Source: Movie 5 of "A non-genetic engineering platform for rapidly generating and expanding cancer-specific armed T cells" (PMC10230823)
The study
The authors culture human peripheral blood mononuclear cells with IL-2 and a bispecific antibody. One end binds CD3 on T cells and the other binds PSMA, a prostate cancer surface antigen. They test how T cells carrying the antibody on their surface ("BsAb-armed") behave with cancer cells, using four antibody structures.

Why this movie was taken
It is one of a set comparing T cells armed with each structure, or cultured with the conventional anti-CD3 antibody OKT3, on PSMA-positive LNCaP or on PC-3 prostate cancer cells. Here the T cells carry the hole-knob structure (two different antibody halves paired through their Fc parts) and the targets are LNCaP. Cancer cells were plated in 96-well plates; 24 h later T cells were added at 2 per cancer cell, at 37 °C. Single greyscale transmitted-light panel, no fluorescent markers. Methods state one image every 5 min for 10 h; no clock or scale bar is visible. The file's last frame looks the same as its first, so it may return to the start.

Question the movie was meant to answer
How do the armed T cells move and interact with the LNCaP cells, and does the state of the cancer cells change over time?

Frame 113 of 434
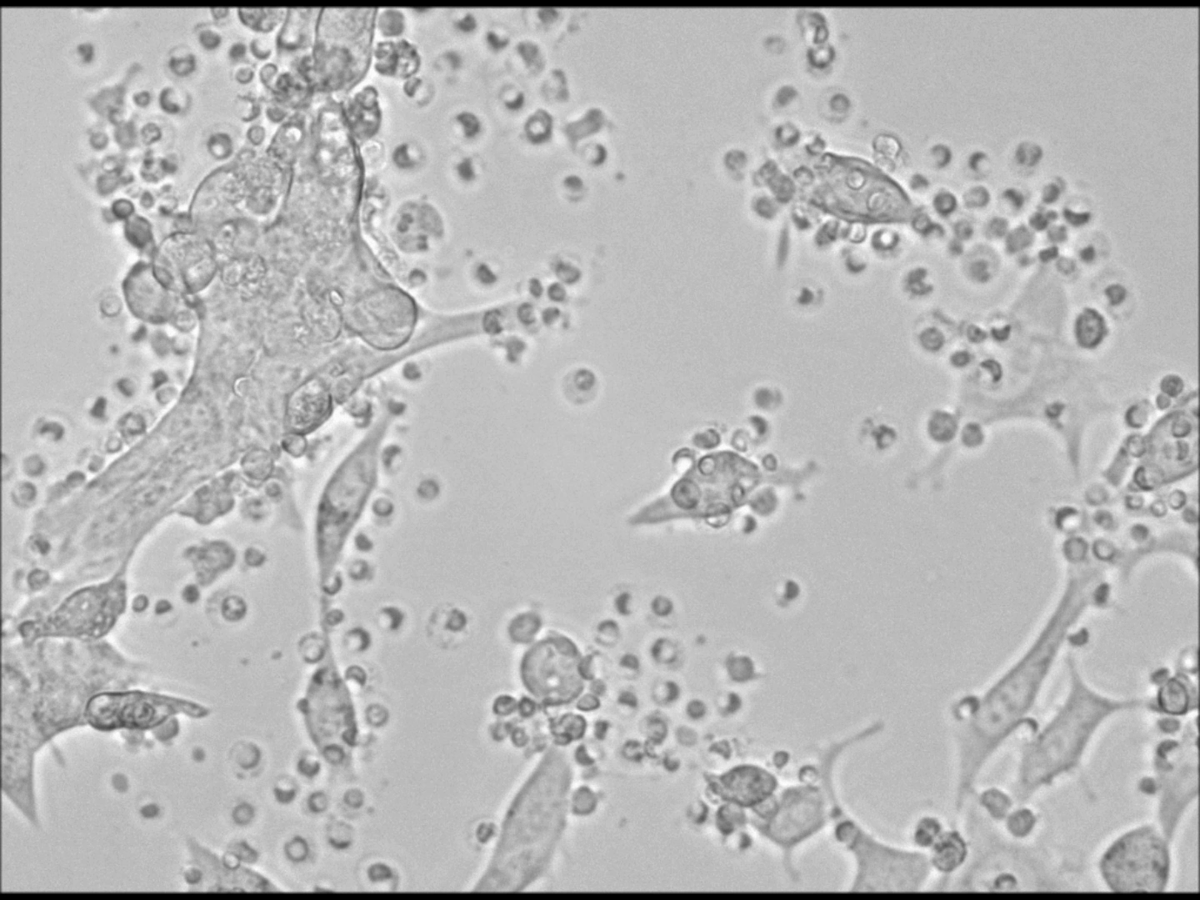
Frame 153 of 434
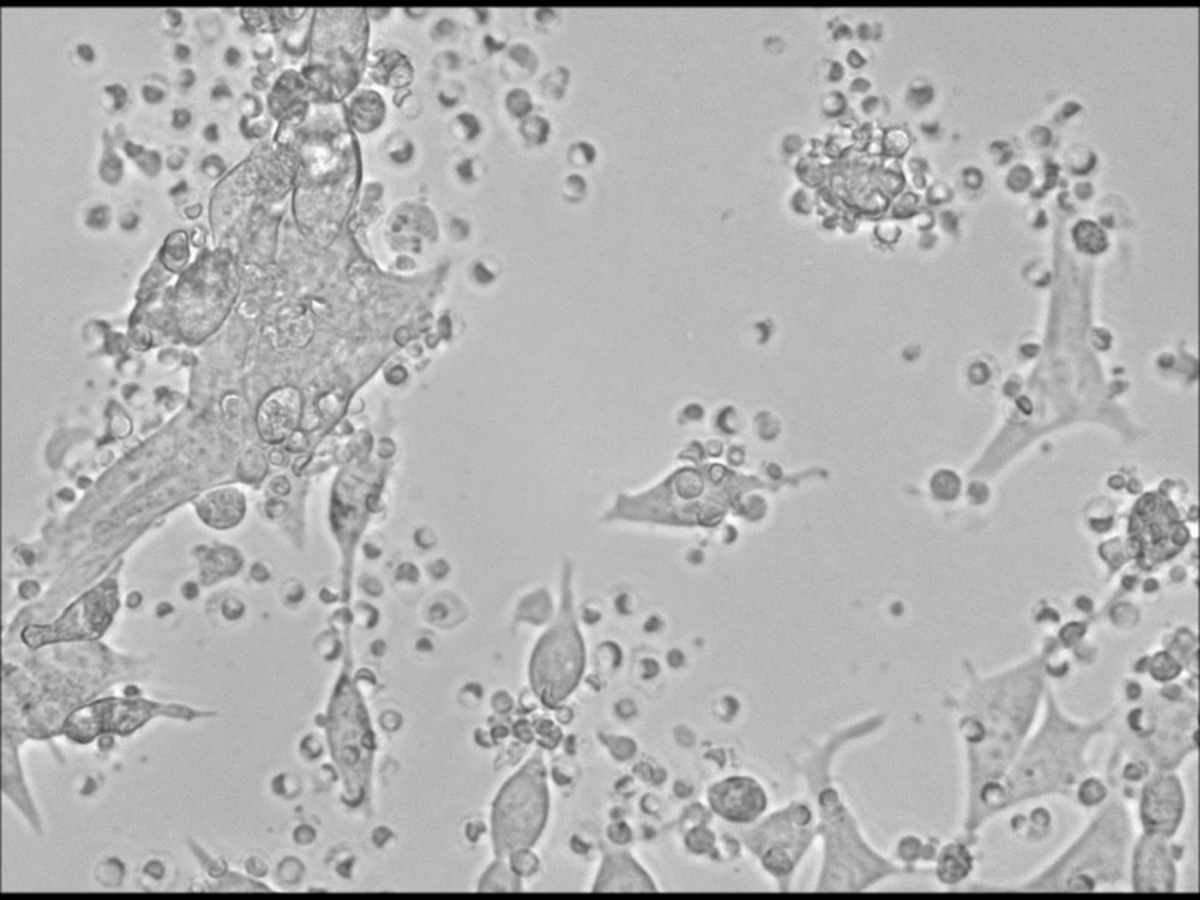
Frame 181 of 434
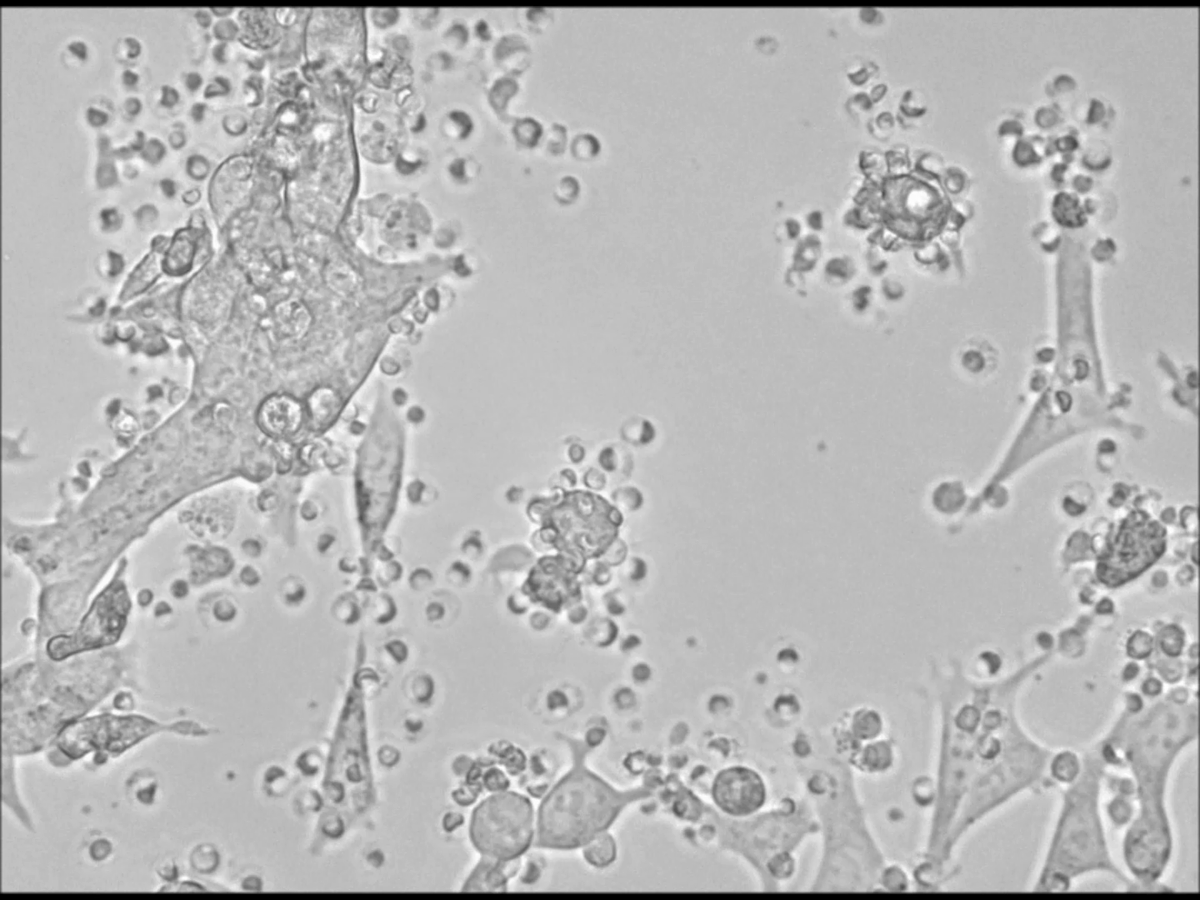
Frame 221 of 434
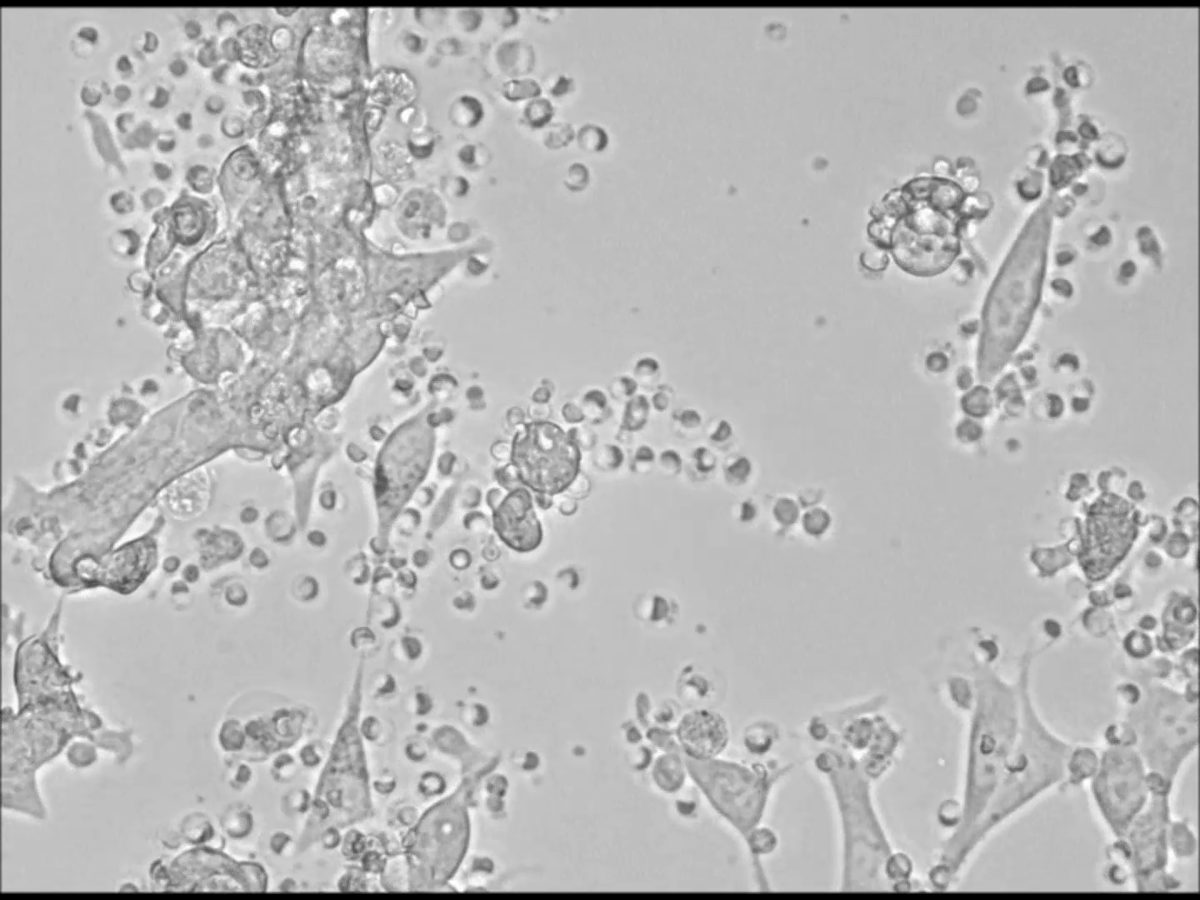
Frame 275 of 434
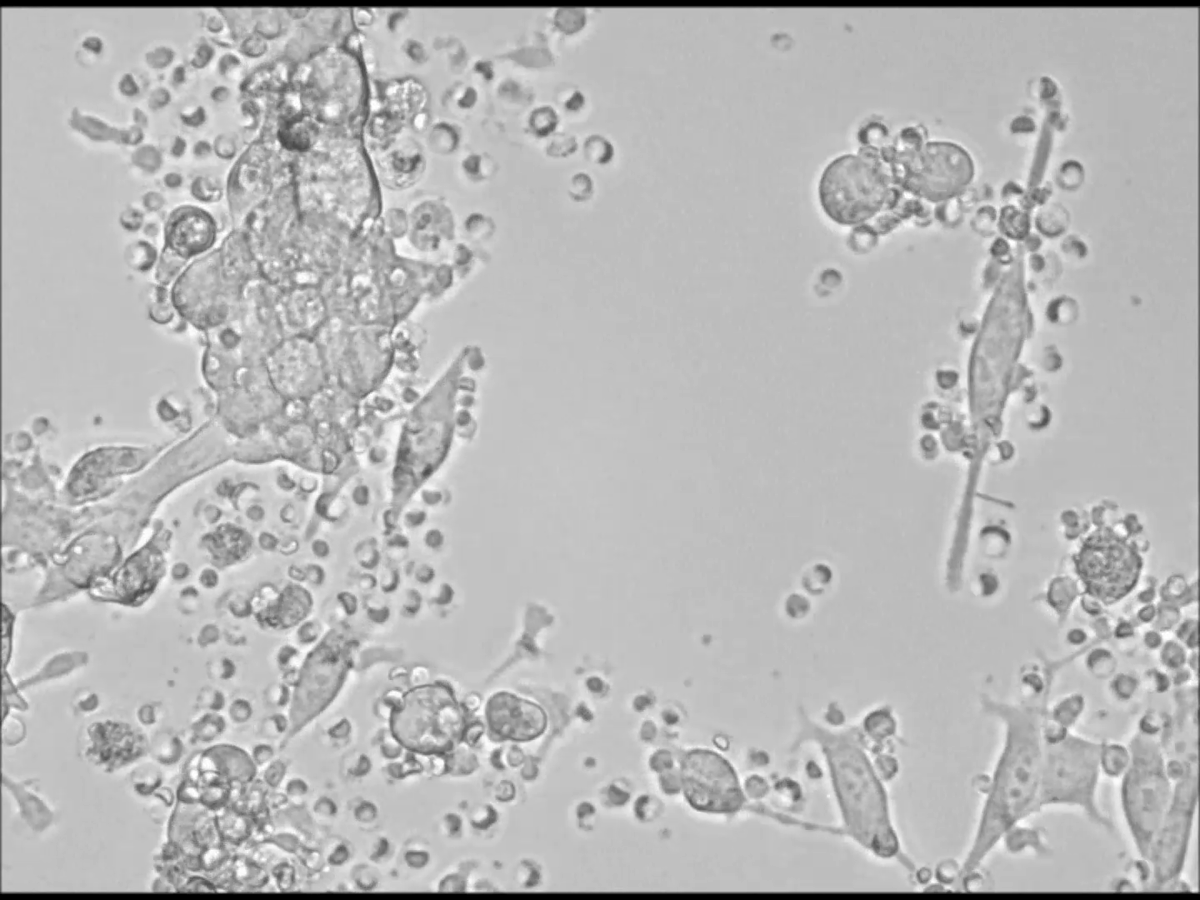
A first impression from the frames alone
A group of lymphocytes leaves a freshly collapsed target and lymphocytes then appear around the next collapsing pair. Lymphocytes pack densely around the upper spindle as it collapses. A loose group then stands off its gap-facing side (about frames 173-198), is strung out across the gap by 210-221, and lymphocytes surround the central pair by 235. The corpse itself stays in place and later carries visibly fewer attached cells. This weakens the summary's idea that bispecific adhesion holds T cells on corpses; at least some appear to disengage. It could be release after killing followed by recruitment to new targets, possibly with chemokine signalling as in T cell swarming described elsewhere. A current is a strong alternative, since corpses also drift later.

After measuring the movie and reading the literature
T cells shift between dying targets; cause unproven
Immune cells standing beside one dying cancer cell do cross to the next, but the movie cannot show that they let go of the first or sought out the second, and two small sets of cells that jumped while keeping their arrangement suggest they were carried.

What cannot be settled comes first. There is no flow tracer, the images are 5 min apart, and most cells cannot be linked from one image to the next. Whether the lymphocytes were carried, crawled or were attracted is therefore inferred from a single event.

The sequence the reader described is there. As the upper LNCaP cell rounds up, lymphocytes crowd its rim; others stand off its lower-left side, string out across the gap and gather beside a second collapsing pair. Stand-off blobs rise from about 3 to 15 and fall to about 1. Blobs around the pair rise from 11-17 to 33-35. That zone was already up to 23 before the marker doublet entered, so the stand-off group was not its only source, and the pair carried lymphocytes earlier.

Did the group leave the dead cell? The counts do not decide. The ring falls by about 7 while the stand-off gains about 12, so up to about 7 of 12 could have been shed; but the corpse compacts at the same time, some cells appear singly from elsewhere, and the ring does not fall when the group departs. The doublet touches the rim once and is then followed mainly by eye; 6 of 13 template steps beat their null and 7 do not.

Did the cells seek the next target? Nothing here shows it. Two small sets, about three cells each, moved 109 and 162 px in one interval with spacing, orientation and attached debris preserved. That suggests they were carried, or towed as bound clusters. By eye, the dying pair was itself later turned and displaced. Against a simple current, the stand-off group as a whole did not stay rigid, the two jumps differ in direction and interval, and 86 of 90 identified patches moved no more than 60 px. Local fluid movement acting on weakly attached cells is my best reading, at about 60%.

None of five other movies gave a verified jump, a weak negative because only 132 of 860 patches could be identified. The paper reports accumulation and killing and shows this corpse as a still in Fig. 3D; the passages read do not discuss release or transport. Swarming by chemokines is known in collagen (PMC7669268), with tests absent here.

By eye, this movie matches the figure's scFv_scFv column rather than hole-knob, and other files seem shifted by one. The construct should be checked with the authors. Beads, a nuclear label and 20-30 s sampling would decide the cause.

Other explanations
1. Shedding from the ring (about 45% for at least some members; compatible with transport). For: ring down about 7 as stand-off rises; the doublet touches the rim at u48. Against: the rise exceeds the loss; other cells appear singly from other sides (by eye, unlinked, u47-49); compaction explains some loss; no loss as the group departs.
2. Chemokine recruitment (about 12%). For: cells gather beside the pair after it starts collapsing. Against: one event, no chemokine readout, pair already carried lymphocytes, 2 sets translated in formation.
3. Crawling as small bound clusters, or one cell towing others (about 20%). Not excluded at 5 min; would also preserve formation.
4. Image drift or repeated frames (<2%): registration mostly under 1 px, occasional sideways offsets of several px, largest 22.7 px at u118-119; repeats removed.

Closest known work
Nearest opened: PMC7669268 (passages): cytotoxic T cells swarm to tumouroids through CCL3/CCL4 in 3D collagen, also human effector and CAR T cells. Same: gathering at engaged targets. Differs: gel, tracked cells, chemokine tests; here liquid culture, unlabelled, one event. Left as new: only two small formation-preserving jumps of unproven cause.
Abstracts only: PMC7614748, CTL disengagement by ectocytosis, so release after killing is already a known process; PMC4288473, serial-killer CAR T cells in nanowells; PMC11355451, stage drift, which moves whole images and is not this. Nothing found on fluid transport of T cells in killing assays in a short search.

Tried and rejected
Whole-group matching: mostly at or below null, including the step in which the group disperses; so 'intact raft' was dropped. Doublet matching: 7 of 13 steps failed. Rosette at u57-59: failed for u58-59, not used. Automatic scan in this movie: 4 hits over 60 px, 2 verified, u69 false, u31 not confirmed. Single-cell linking: ambiguous at 5 min. Debris as flow tracer: not re-identifiable. Gap-box count: mixed with specks and cells beside the pair.

